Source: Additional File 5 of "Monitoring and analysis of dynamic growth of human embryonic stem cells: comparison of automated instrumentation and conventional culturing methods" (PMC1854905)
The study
The authors use an automated incubator-microscope with machine vision (Cell-IQ) to film and analyse living, unlabelled human embryonic stem cell (hESC) colonies, and compare a conventional serum-replacement medium with a xeno-free medium, X-vivo 10.

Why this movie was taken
It is the X-vivo 10 example; a companion movie shows a colony in conventional medium. Small hESC aggregates were seeded on gamma-irradiated human foreskin fibroblasts (feeder cells) after gradual adaptation to the medium. The line is HS237 or HS293; which one is not stated. Single-panel greyscale phase contrast, 10x objective, no labels or dyes. Larger areas could be recorded as stitched grids of fields. The caption gives day 3 to day 7 after passaging; regions were generally imaged every 40 to 60 min, but the interval for this movie is not given. No clock or scale bar is evident in the supplied frames. The grey and black strips at the bottom are not part of the culture.

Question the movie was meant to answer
How do the size and appearance of an hESC colony behave over these days in X-vivo 10 medium?

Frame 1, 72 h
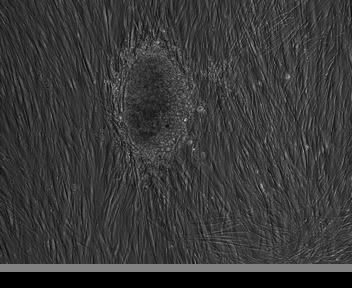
A colony of human embryonic stem cells is growing on a carpet of fibroblasts that feed it but, after irradiation, should not divide. Such feeders generally supply matrix and secreted factors that help keep stem cells undifferentiated; human feeders make FGF2 and less activin A than mouse ones [PMC3270482]. The stem cells cling together through E-cadherin, and colonies of several lines were found to double in about 19 to 29 hours [PMC5339810], so a healthy colony normally expands as a compact, smooth-edged sheet. X-vivo 10 replaces the usual serum-replacement medium, and the test is whether the colony keeps expanding and stays compact, or instead stalls, differentiates or loses cells.

Three days after passaging, the aggregate has attached and survives as one oval colony. Its core is dark and its individual cells are hard to resolve, probably because cells are piled in several layers that scatter light, though accumulated dead cells could contribute. Toward the margin the colony thins, and small, tightly packed cells become visible, especially on the side away from the sharper, feeder-lined border. The feeders form a confluent, aligned layer that bends around the colony, whose long axis follows theirs; they may be constraining its spread. A few rounded, bright cells at the edge could be dividing, detached or dying; one frame cannot tell, nor can phase contrast alone establish pluripotency.

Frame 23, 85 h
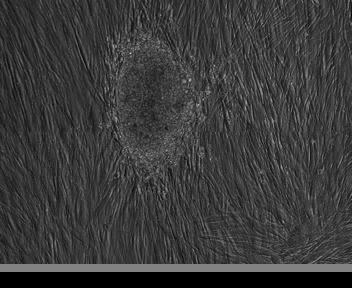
The colony is growing and probably flattening, as stem cells from its thick centre take up more of the surface. Over 13 hours its outline widens by about 15% and lengthens by somewhat less, so its footprint grows by roughly a quarter while it stays a single compact oval. Meanwhile the dark core fades, mostly between about 76 and 81 h, and then stays faint as a more even, granular texture. This favours the piled-cell explanation over a fixed mass of dead cells, although a focus change could exaggerate the lightening. Division probably adds cells while adhesion to the matrix draws them outward. Some of the larger footprint may therefore be spreading rather than new cells, and area alone cannot separate the two.

The feeders still bend around the colony, and the margin advances against them, so any constraint is incomplete. Cells are probably pushing the fibroblasts aside or moving over or beneath them. Rounded cells come and go at the edge without visible erosion of the colony, so any cell loss has not outweighed expansion in X-vivo 10 so far.

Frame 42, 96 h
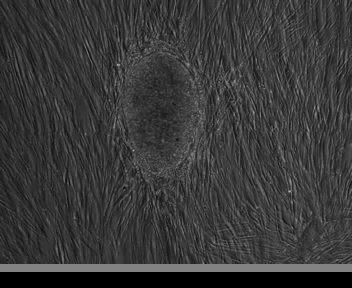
The colony spreads only slightly more until about 91 h, then draws in a little and takes on a more compact, smoother-edged oval. Over 11 hours there is no net gain: the footprint loses roughly 5 to 10%, most of it in the single step between the images at about 91 and 93 h, when the whole field also shifts. The ragged, granular margin on the side away from the originally sharper border evens out at the same time, fewer bright cells stand out there, and a distinct rim then runs around most of the colony. The dish was probably disturbed, perhaps by a medium change, which could rinse loose cells away and alter focus; cadherin junctions and actomyosin tension may also pull marginal cells into line.

The centre darkens again relative to the rim, mostly after that step and still increasing at 96 h, when the field is steady. If division continues without spreading, new cells may be packing or piling up there, but slower proliferation or cell loss could also hold the area steady. Because focus probably changed too, the flattening I inferred earlier is less secure. The feeders shift along with the colony, so it is not migrating.

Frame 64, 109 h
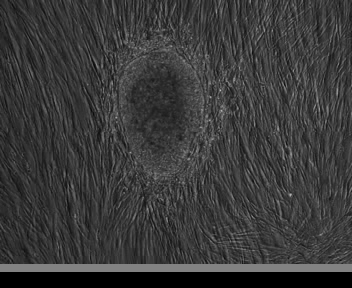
The colony is expanding again, modestly and in both directions, while sorting into a thick centre and a thinner outer zone. Over 13 hours it widens by roughly a tenth and lengthens by slightly less, so its footprint grows by about a fifth and the earlier halt now looks like a pause. The gain builds gradually rather than in a late burst. From about 103 h the diffuse dark centre tightens into a more distinct core inside a broad, paler band of fine-grained cells. Because this persists through several successive images, focus alone is an unlikely cause.

Division is probably adding cells throughout, with those near the margin spreading on matrix while the centre stays multilayered. Central differentiation or dead-cell build-up could also darken the core, and phase contrast cannot exclude either.

The edge stays smooth and unbroken, consistent with strong cell-cell adhesion. Feeders around it look more crowded and granular, probably because the widening colony is compressing them. Small bright bodies beside one flank could be dying cells or debris, but the colony itself is not fragmenting.

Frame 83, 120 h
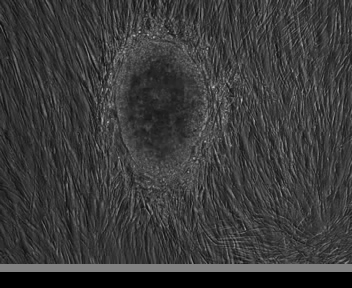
The colony keeps expanding along both axes while its centre probably thickens. Over 11 hours it lengthens by roughly a tenth and widens a little less, gradually and at both ends. The two gains are close in proportion, so they give little evidence that the aligned feeders steer its growth. Division with outward spreading would explain this, though area cannot give a cell count.

The core darkens from about 110 h, most strongly around 113 h, while a paler rim persists. Thin marginal cells therefore are not spreading at the core's expense; new cells are probably piling up centrally. From about 117 h the core also turns from finely granular to blotchy, with paler patches. Uneven layering, early differentiation or dying cells, perhaps poorly supplied deep inside, could cause this, but focus and video compression also blur such texture.

The feeder collar stays crowded and the end margins blend into it, suggesting that colony cells are pushing among or beneath the fibroblasts. Bright bodies remain outside the largely intact edge, without visible fragmentation.

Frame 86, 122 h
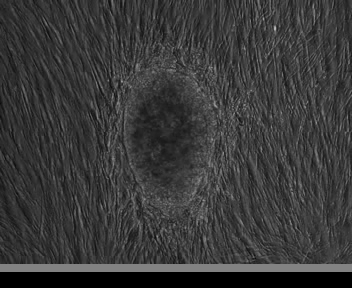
The colony shows no clear growth over these two hours, which is expected when hESCs take a day or more to divide. Its width is essentially unchanged and its length is about the same within the uncertainty of its blurred ends. The colony and the surrounding feeders have shifted together, so the colony has not migrated; the dish was probably moved or repositioned, perhaps for a medium change.

The thick, dark core and paler rim persist, and the main pale patch within the core keeps roughly its place relative to the colony. That makes compression a less likely cause of the blotchiness I noted at 120 h and favours real unevenness, probably in cell layering, although differentiation or dying cells remain possible.

Fewer bright bodies dot the margin. Loose dead cells or debris may have been washed away, but a focus change could also hide them. The edge remains continuous and the feeder collar crowded, so cohesion has survived the disturbance.

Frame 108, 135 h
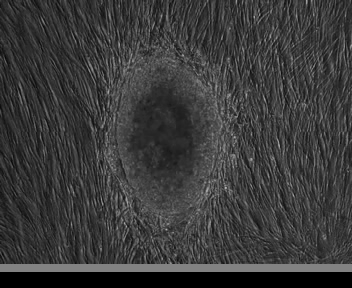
The colony is now expanding in every direction, with the growth concentrated in its thin outer zone. Over 13 hours it widens by roughly 13 to 15% and lengthens by about a tenth, fairly steadily, while the dark core stays about the same size. The paler, fine-grained rim therefore broadens. Division near the margin, outward spreading on matrix, or cells leaving the core's flanks could all supply it, and the movie cannot separate them. At both ends the smooth edge advances into granular zones that earlier lay outside it, supporting the idea that colony cells were already pushing among the feeders there.

The core remains thick, but its pale patches rearrange and its texture smooths, so the lasting patch I relied on at 122 h is weaker evidence for a fixed structure; moving cells, dying cells or compression could explain the change.

The feeders stay compressed along the flanks without halting the advance. Small bright bodies reappear beside the margin from about 126 h, possibly shed or dying cells, yet the colony stays cohesive and any loss is outweighed.

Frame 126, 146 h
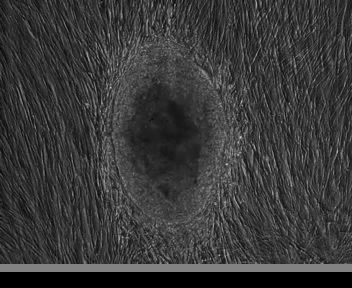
The colony is still expanding, but its thick centre now grows along with the thin outer zone. Over 11 hours it gains roughly a tenth in width and slightly more in length, without an obvious pause. The dark core widens and lengthens more strongly, mainly toward one end, while the pale rim keeps about the same width along the flanks. The rim-focused growth at 135 h was therefore a phase, not a lasting shift. New cells are probably piling up behind the advancing margin, faster than spreading can thin them, although differentiation or trapped dead cells could also darken the core.

Small dark patches appear near the core's extending end from about 140 h and gather there, which suggests local thickening or cell death.

The margin remains smooth and continuous, and the feeders are still crowded along it. Beyond that same end the fibroblast layer looks more granular, perhaps compressed or infiltrated by colony cells. The few bright bodies beside one flank show no sign of substantial loss.

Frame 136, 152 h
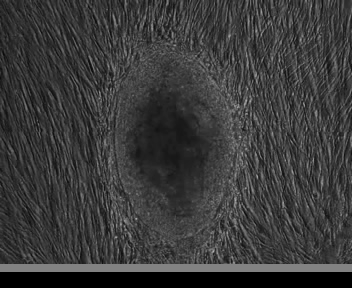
The colony keeps expanding while its thick centre extends, now mainly toward the end where the fibroblasts had become granular. Over six hours it widens and lengthens by about 5% each. By 150 h the margin has advanced over part of that granular zone, while the opposite end barely moves. This fits that zone being a front that colony cells were compressing or entering. The whole field then shifts slightly, so some late displacement is not growth.

The small dark patches at the core's leading end merge into it by about 150 h, as the core's tip advances. This favours local thickening over a discrete pocket of dead cells, though dying cells could still be enclosed. The tip seems to reach farther again at 152 h, but that comes in the same step as the field shift and a change in brightness, so focus or lighting may account for it. Division probably feeds both piling and spreading. The pale rim stays present all round.

The margin remains smooth and unbroken, and few bright bodies lie beside it, so there is no visible sign of stalling or disintegration in X-vivo 10.

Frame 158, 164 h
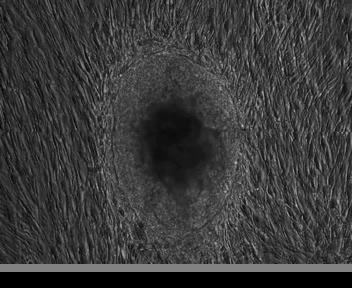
The colony's expansion slows to a halt, while its thick centre becomes a rounder, much denser core. Over 12 hours it widens by only about 4 to 5%, all of it by about 160 h, and its length hardly changes: the end that was invading the granular feeder zone edges forward at first, then draws back slightly. The edge there becomes harder to trace, so a small change in length is uncertain.

The core's ends draw in gradually through 160 h. It then begins to darken by about 162 h and by 164 h is markedly darker and rounder, with a faint tail along the colony's axis. Its overall dark area is about the same as at 152 h, so it has changed shape and density more than size. The pale rim is correspondingly broader at both ends. Cells may be piling up or contracting together centrally, or dying and differentiating deep inside, where oxygen and nutrients are probably limited. Feeder texture changes in the last step, so focus may exaggerate the darkening.

The margin stays mostly smooth, without visible fragmentation or mass shedding. Cohesion therefore persists in X-vivo 10, but a denser core is not evidence of pluripotency.

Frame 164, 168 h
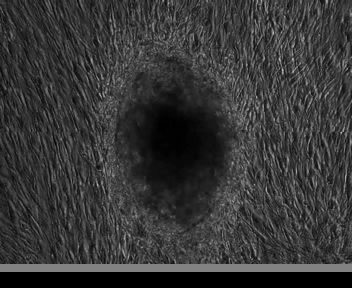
The colony stops expanding, contracts slightly and turns dense across most of its area within four hours, far too fast for growth in cells that divide about once a day. By 166 h the core is darker and wider; by 168 h its centre is nearly black, and darkness covers roughly three quarters of the footprint, leaving little of the pale, fine-grained zone. The cells of the rim move inward from both flanks, and the nearest feeders are dragged after them, less with distance, while distant feeders stay put. The outline shrinks only a few percent. Existing cells are therefore contracting, probably through actomyosin tension on their junctions, but so small a loss of area cannot by itself make the sheet so opaque. Cells are probably also rounding up, mounding or dying. In another time-lapse study, dying hESC colonies also contracted, though they shed dead cells [PMC4743914], which is not evident here.

The feeders keep their average brightness and alignment, which argues against a lighting change; their texture sharpens, so focus may contribute. The steady progression suggests that the 164 h darkening was the start of a real change, more than focus.

A granular collar remains outside the dark mass, probably crowded feeders and some thin colony cells. The colony has not broken up, but after days of expansion in X-vivo 10 its appearance no longer matches a thin, uniform hESC sheet.

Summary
The human embryonic stem cells grow as one cohesive colony on fibroblast feeders. Division probably supplies cells, cadherin junctions hold them together, and matrix adhesion spreads them outward against the feeders.

At 72 h the colony is a small oval with a dark, probably multilayered centre. It grows by about a quarter to 85 h, then pauses, shrinking slightly and smoothing its edge in one step near 92 h that coincides with a whole-field shift. By 109 h it is expanding again, with a thick core inside a thin, pale rim. A second field shift at about 122 h leaves it intact. Growth favours the rim to 135 h, then core and rim together to 152 h, when the footprint is about 2.7 times that at 72 h. Feeders crowd around it without stopping it.

Expansion ends at about 160 h, near 2.9 times the starting area, and the core then condenses. By 168 h most of the colony is dense and its rim has been pulled slightly inward, through contraction together with mounding, death or differentiation.

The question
In X-vivo 10 this colony enlarges nearly threefold in area between 72 and 160 h, with a pause near 96 h, then shrinks by several percent by 168 h. It stays oval and cohesive. Its appearance moves from a dark centre with a ragged margin (72 h), through a smooth-edged colony with core and pale rim (109, 122 and 152 h), to a mostly dense mass (168 h).

The companion colony in conventional medium enlarges about three and a half times or a little more over its day 3 to 7 film. It spreads as a thin, even sheet around one dark, off-centre core that grows far less than the sheet, and never darkens throughout. The clearest difference is therefore thickness and the final darkening, more than size. With one colony per medium, it cannot be assigned to the medium, and phase contrast cannot separate thickening, differentiation and death.

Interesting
The colony darkens across most of its area between 164 and 168 h, too fast for division. Rim cells and the nearest feeders move inward at the same time, so contraction is real, but a loss of only a few percent in area cannot explain the opacity alone. Mounding or deterioration may add to it. Confocal height measurements, a viability dye, OCT4 staining and blebbistatin, which blocks myosin, would test this.

The footprint takes roughly 55 h to double, whereas published hESC colonies doubled in 19 to 29 h [PMC5339810]. Many new cells may have piled up or been lost, or division may have been slow. The companion's spread is not dramatically faster, so culture conditions or the line may matter more than the medium. Labelled nuclei tracked in three dimensions would tell.

The length falls from about 1.7 times the width at 72 h to about 1.5 to 1.6 by 91 h and then stays near that. The colony thus grows slightly rounder, which argues against aligned feeders steering it; they may only preserve the initial shape. Confidence is moderate, since the end margins blur. Round aggregates seeded on aligned, random or no feeders would test it.

Core and rim take turns growing: the rim to 135 h, then both to 152 h. Piling and spreading may alternate as crowding rises and is relieved. Confidence is low, because focus alters the core's apparent size.

